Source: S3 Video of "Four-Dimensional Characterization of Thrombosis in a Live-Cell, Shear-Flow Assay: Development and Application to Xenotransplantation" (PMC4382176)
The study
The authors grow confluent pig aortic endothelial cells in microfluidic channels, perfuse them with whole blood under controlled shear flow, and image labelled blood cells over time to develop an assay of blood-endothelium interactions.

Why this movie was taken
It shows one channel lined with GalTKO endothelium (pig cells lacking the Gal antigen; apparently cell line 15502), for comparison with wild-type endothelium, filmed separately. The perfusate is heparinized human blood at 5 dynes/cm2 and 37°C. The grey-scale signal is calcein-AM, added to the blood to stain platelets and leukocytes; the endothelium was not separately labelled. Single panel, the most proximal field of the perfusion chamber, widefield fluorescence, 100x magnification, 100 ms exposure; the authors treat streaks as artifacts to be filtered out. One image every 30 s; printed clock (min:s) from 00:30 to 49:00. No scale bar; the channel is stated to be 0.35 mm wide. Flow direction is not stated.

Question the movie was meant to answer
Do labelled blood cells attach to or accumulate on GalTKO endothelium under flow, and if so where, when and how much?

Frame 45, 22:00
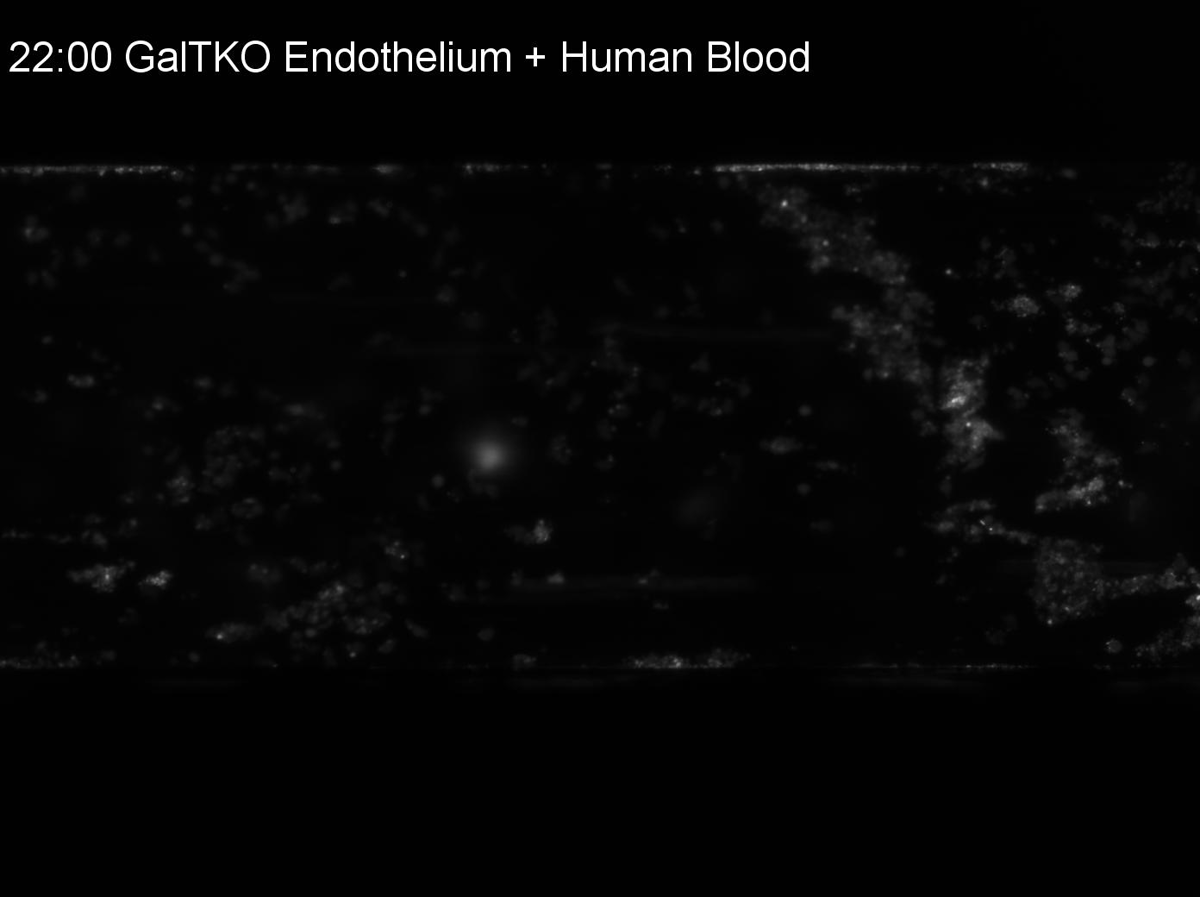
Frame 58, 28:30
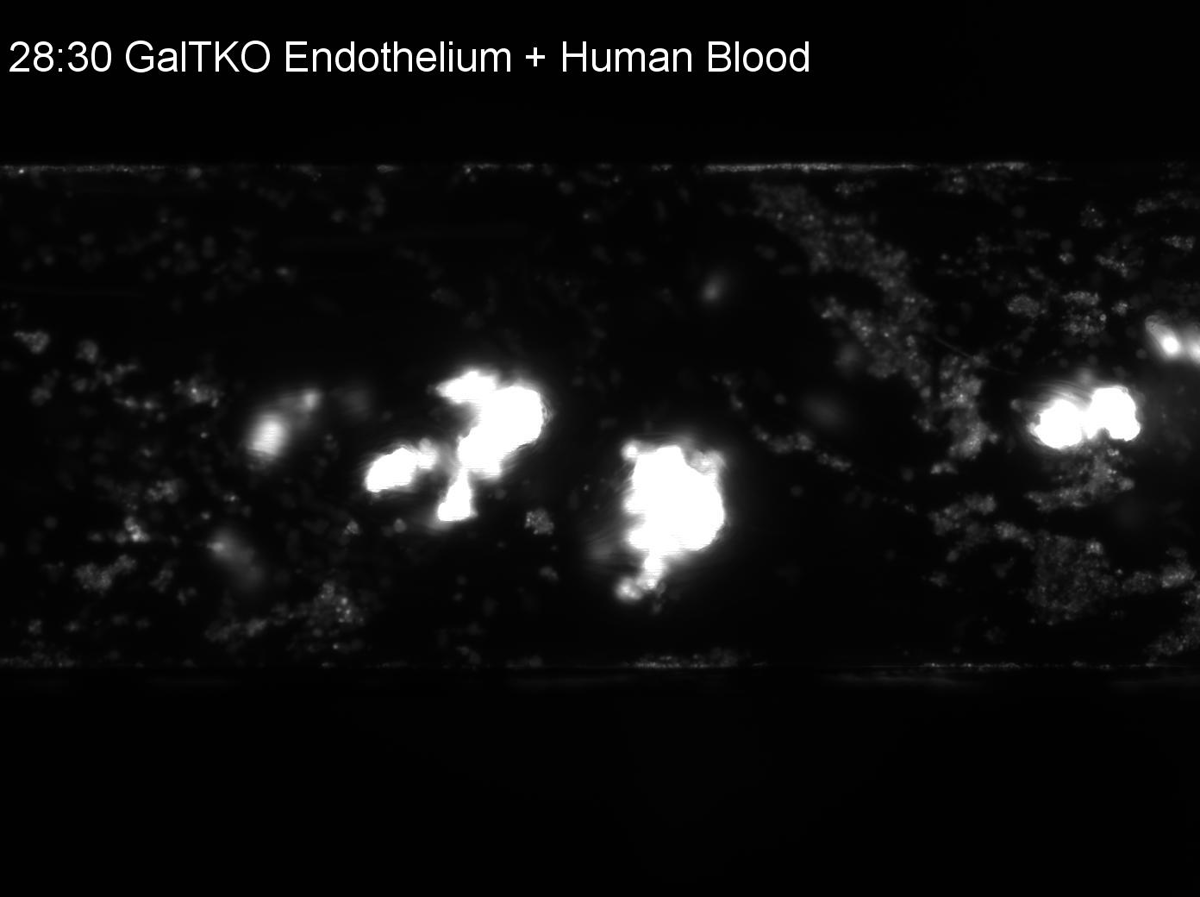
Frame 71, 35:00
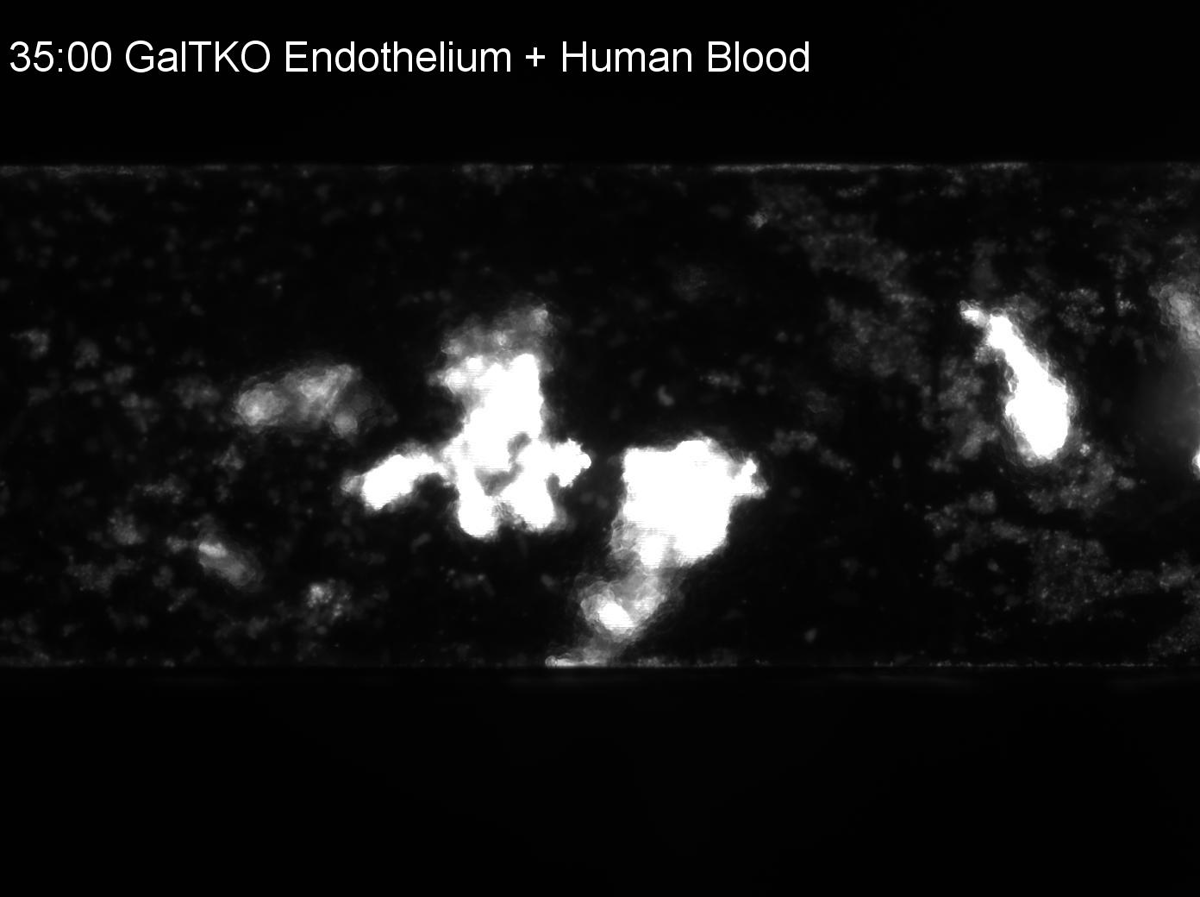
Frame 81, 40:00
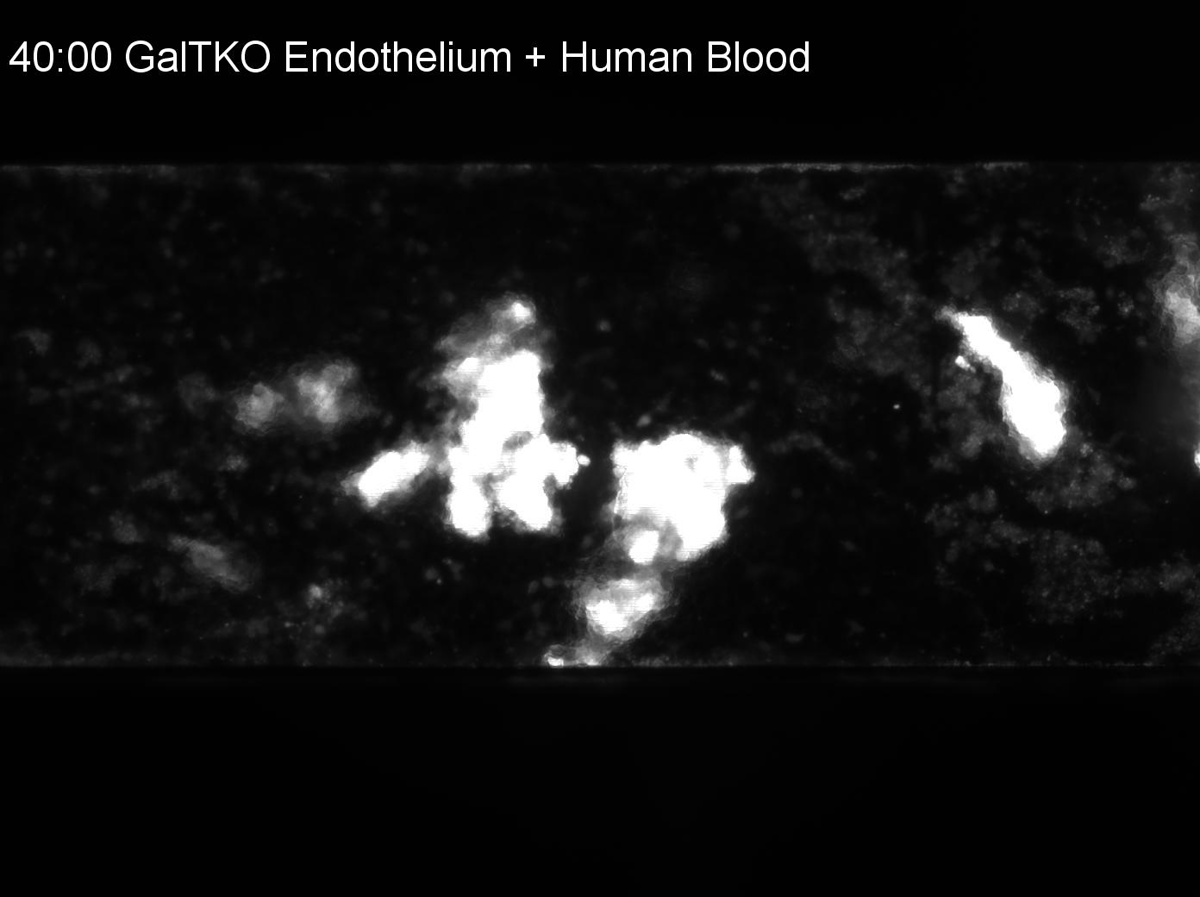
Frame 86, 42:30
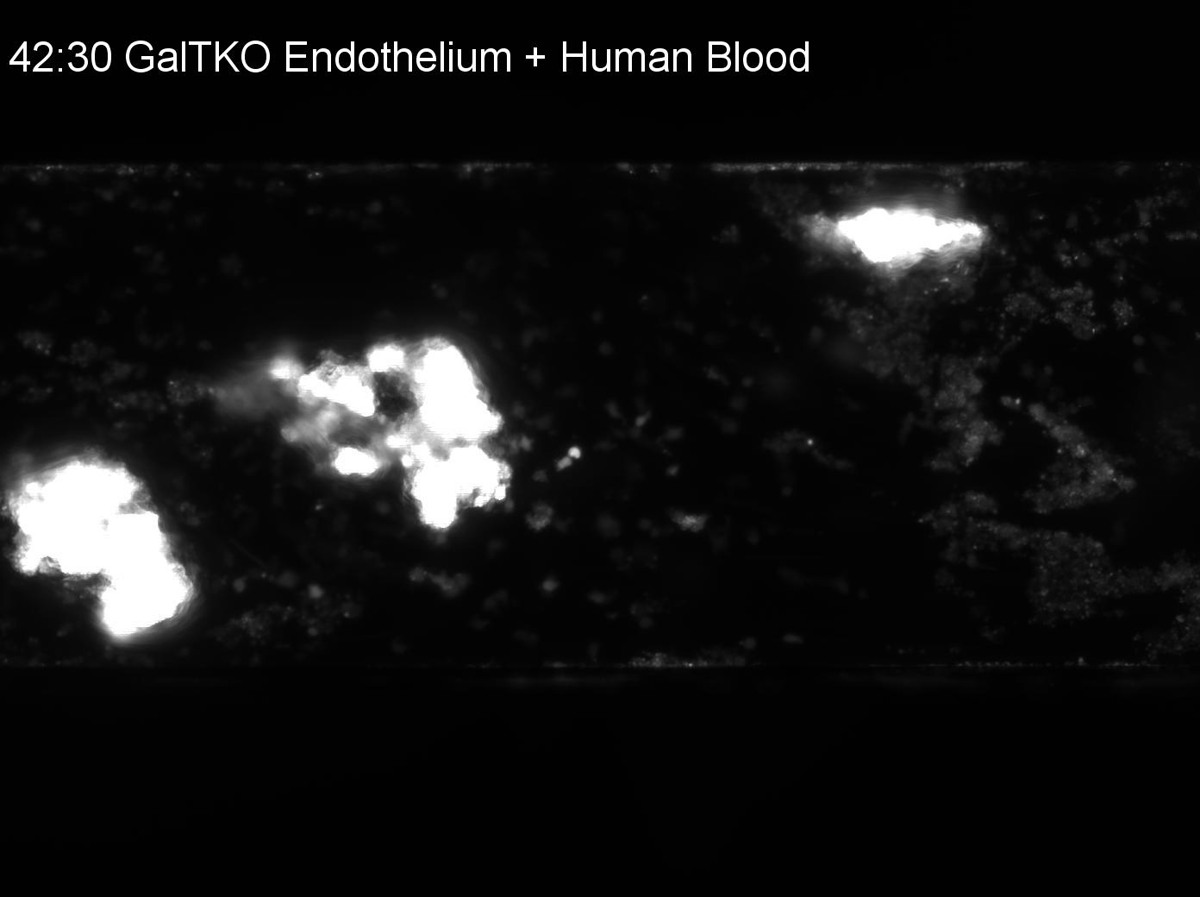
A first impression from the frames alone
Blood slows in the lane the thrombi leave open, so the main blockage may lie outside this field. Frames: a streak bowing past the first thrombus at 29:30 implies nearly 3 mm/s if the channel width sets the scale. Streaks in the same open lane at 30:30 and 32:00 are only a fraction as long, and then none is clear until the collective shift at 40:30. Established physics: at constant flow, narrowing should speed up blood in the remaining gap, while in a pressure-driven chamber a short partial obstruction adds only modest resistance. Inference: the drop may reflect an unseen plug upstream or downstream, or a falling drive pressure. The thrombus arrest and remodelling from 32:00 to 40:00 would then be behaviour under near-stasis, not at 5 dynes/cm2.

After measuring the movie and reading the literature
Blood nearly stopped for eight minutes, then restarted
In one film of human blood over pig vessel-lining cells, movement of the blood fades and becomes undetectable in the middle of the field from about 32:30 to 40:00 although about half the channel width looks open, then returns at 40:30 as the large clots shift; why it stopped is not known.

Limits first. This is one channel with one stop. No distal field, pressure record or depth exists, so the cause is untested. One of three regions did not separate before from during.

What happens. Heparinized human blood runs over GalTKO pig endothelium, and from about 25 minutes bright thrombi grow in mid-channel. Passing labelled cells smear into streaks in the 100 ms exposure. At 29:30 one bows round the first thrombus at about 3 mm/s. Streaks then shorten unevenly: 1.2-1.5 mm/s at 30:00, 0.6 at 30:30, about 1.3 at 31:30, 0.3 at 32:00. Depth is unknown, so these are rough. Streaks appear in 21 of 38 frames before and after, but 1 of 15 during f66-80.

Because streaks are sparse, I measured the smear of the dim texture. In the upper lane it is 1.21 before, 0.94 in f67-80 and 1.20 after. None of the 9 frames just before or 16 after falls as low as the stop's maximum, though one earlier moving frame (f52) does. The lower-right lane agrees, with 3 of 25 moving frames overlapping; the left region does not separate before from during. Cell-scale structure during the stop far exceeds noise outside the channel, so the lanes are not simply empty, although adherent cells contribute. Simulation suggests speeds below very roughly 70 um/s. One thrombus still creeps leftwards, so a weak push remained. At 40:30 direction returns and two thrombi shift about 47 and 69 px.

Why. Visible thrombus does not explain it: open width was 0.54-0.56 while moving, 0.51-0.55 while still, 0.47 when moving again, the restart being narrowest at all three brightness cuts. A plug elsewhere, later displaced, is my inference, about 60%. A pressure interruption remains possible: the wild-type movie flickers back at 39:00-39:30, yet was flowing when this channel stopped. An unlabelled or full-depth clot inside the field is also possible.

In print. The paper presumes occlusive flow loss only for primary wild-type cells. Its Figure 1B, by eye, ends at movie time 40:00 though labelled 50 minutes. Figures 2-4 carry no flow information. Stop followed by renewed flow is known; PMC3880267 defines thrombus detachment that way.

Verdict. The slowing is real, and is a near-stop with recovery in the central lanes. Where the block lay is unproven. This is a caution about one published record, about eight minutes of which was probably not at 5 dynes/cm2, not new biology.

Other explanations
1. Drive-pressure interruption or operator action (about 18%). For: smooth fade and full return; S1 flickers back at 39:00-39:30, a minute before S3 restarts. Against: S1 still flows at f66-67 when S3 has stopped; T3 still creeps. Whether S1 and S3 shared a run is not stated. Untested: pressure log.
2. Blockage inside the field, by unlabelled red-cell or fibrin clot or by thrombus filling the 70-um depth (about 14%). For: widefield 2D cannot exclude it. Against: silhouette nearly constant; lane cells remain visible; heparinized blood had ACT over 999 s in 5 of 5 listed series, making fibrin less likely. Untested: depth, brightfield.
3. Flow really normal, few or near-wall cells in view (about 8%). For: streakless frames occur early too; f52 has a low ratio with moving blood; the left region does not separate; f62 and f65 streaks are sharp, so may be near-wall cells. Against: two lanes lose direction through 14 frames and regain it; structure far exceeds camera noise.
4. Duplicated frames or focus loss: rejected; successive frames differ by over 2 grey levels and adherent cells stay visible.

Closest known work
Nearest: PMC3880267 (passages opened). Human blood in collagen-coated stenotic microchannels; defines thrombus detachment as resumption of flow above threshold after occlusion, observed with microscopy. Same: stop then return. Differs: plug in the monitored stenosis, higher shear, no living endothelium. Left as new: only the instance, in a GalTKO endothelial channel whose imaged field stays about half open, and the caution for this dataset.
PMC7596481 (passages opened): flow arrest by thrombus under constant pressure; no spontaneous return in passages read.
PMC6915499 (passages opened): review; flow can divert from occluding channels in a multichannel device.
PMC6863762 (passages opened): review of occlusion and embolization; nothing closer in passages read.
PMC4382176 (source): presumed occlusive flow loss, primary wild type only.

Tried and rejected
Plain autocorrelation of frame differences: dominated by bright streaks and adherent cells. First streak list: cluttered by adherent cells, output cut. Streak counts alone: weak, since many early frames have none. Left region: failed to separate before from during. Clot contraction in stasis: not established, not claimed. First reader's claim that streaks were only short from 30:30: rejected, f64 has 174-185 px streaks. Phase correlation on the floor at f73 (110 px) was a failed fit. Pixel registration of Fig 1B: not possible, figure files not in the sandbox.

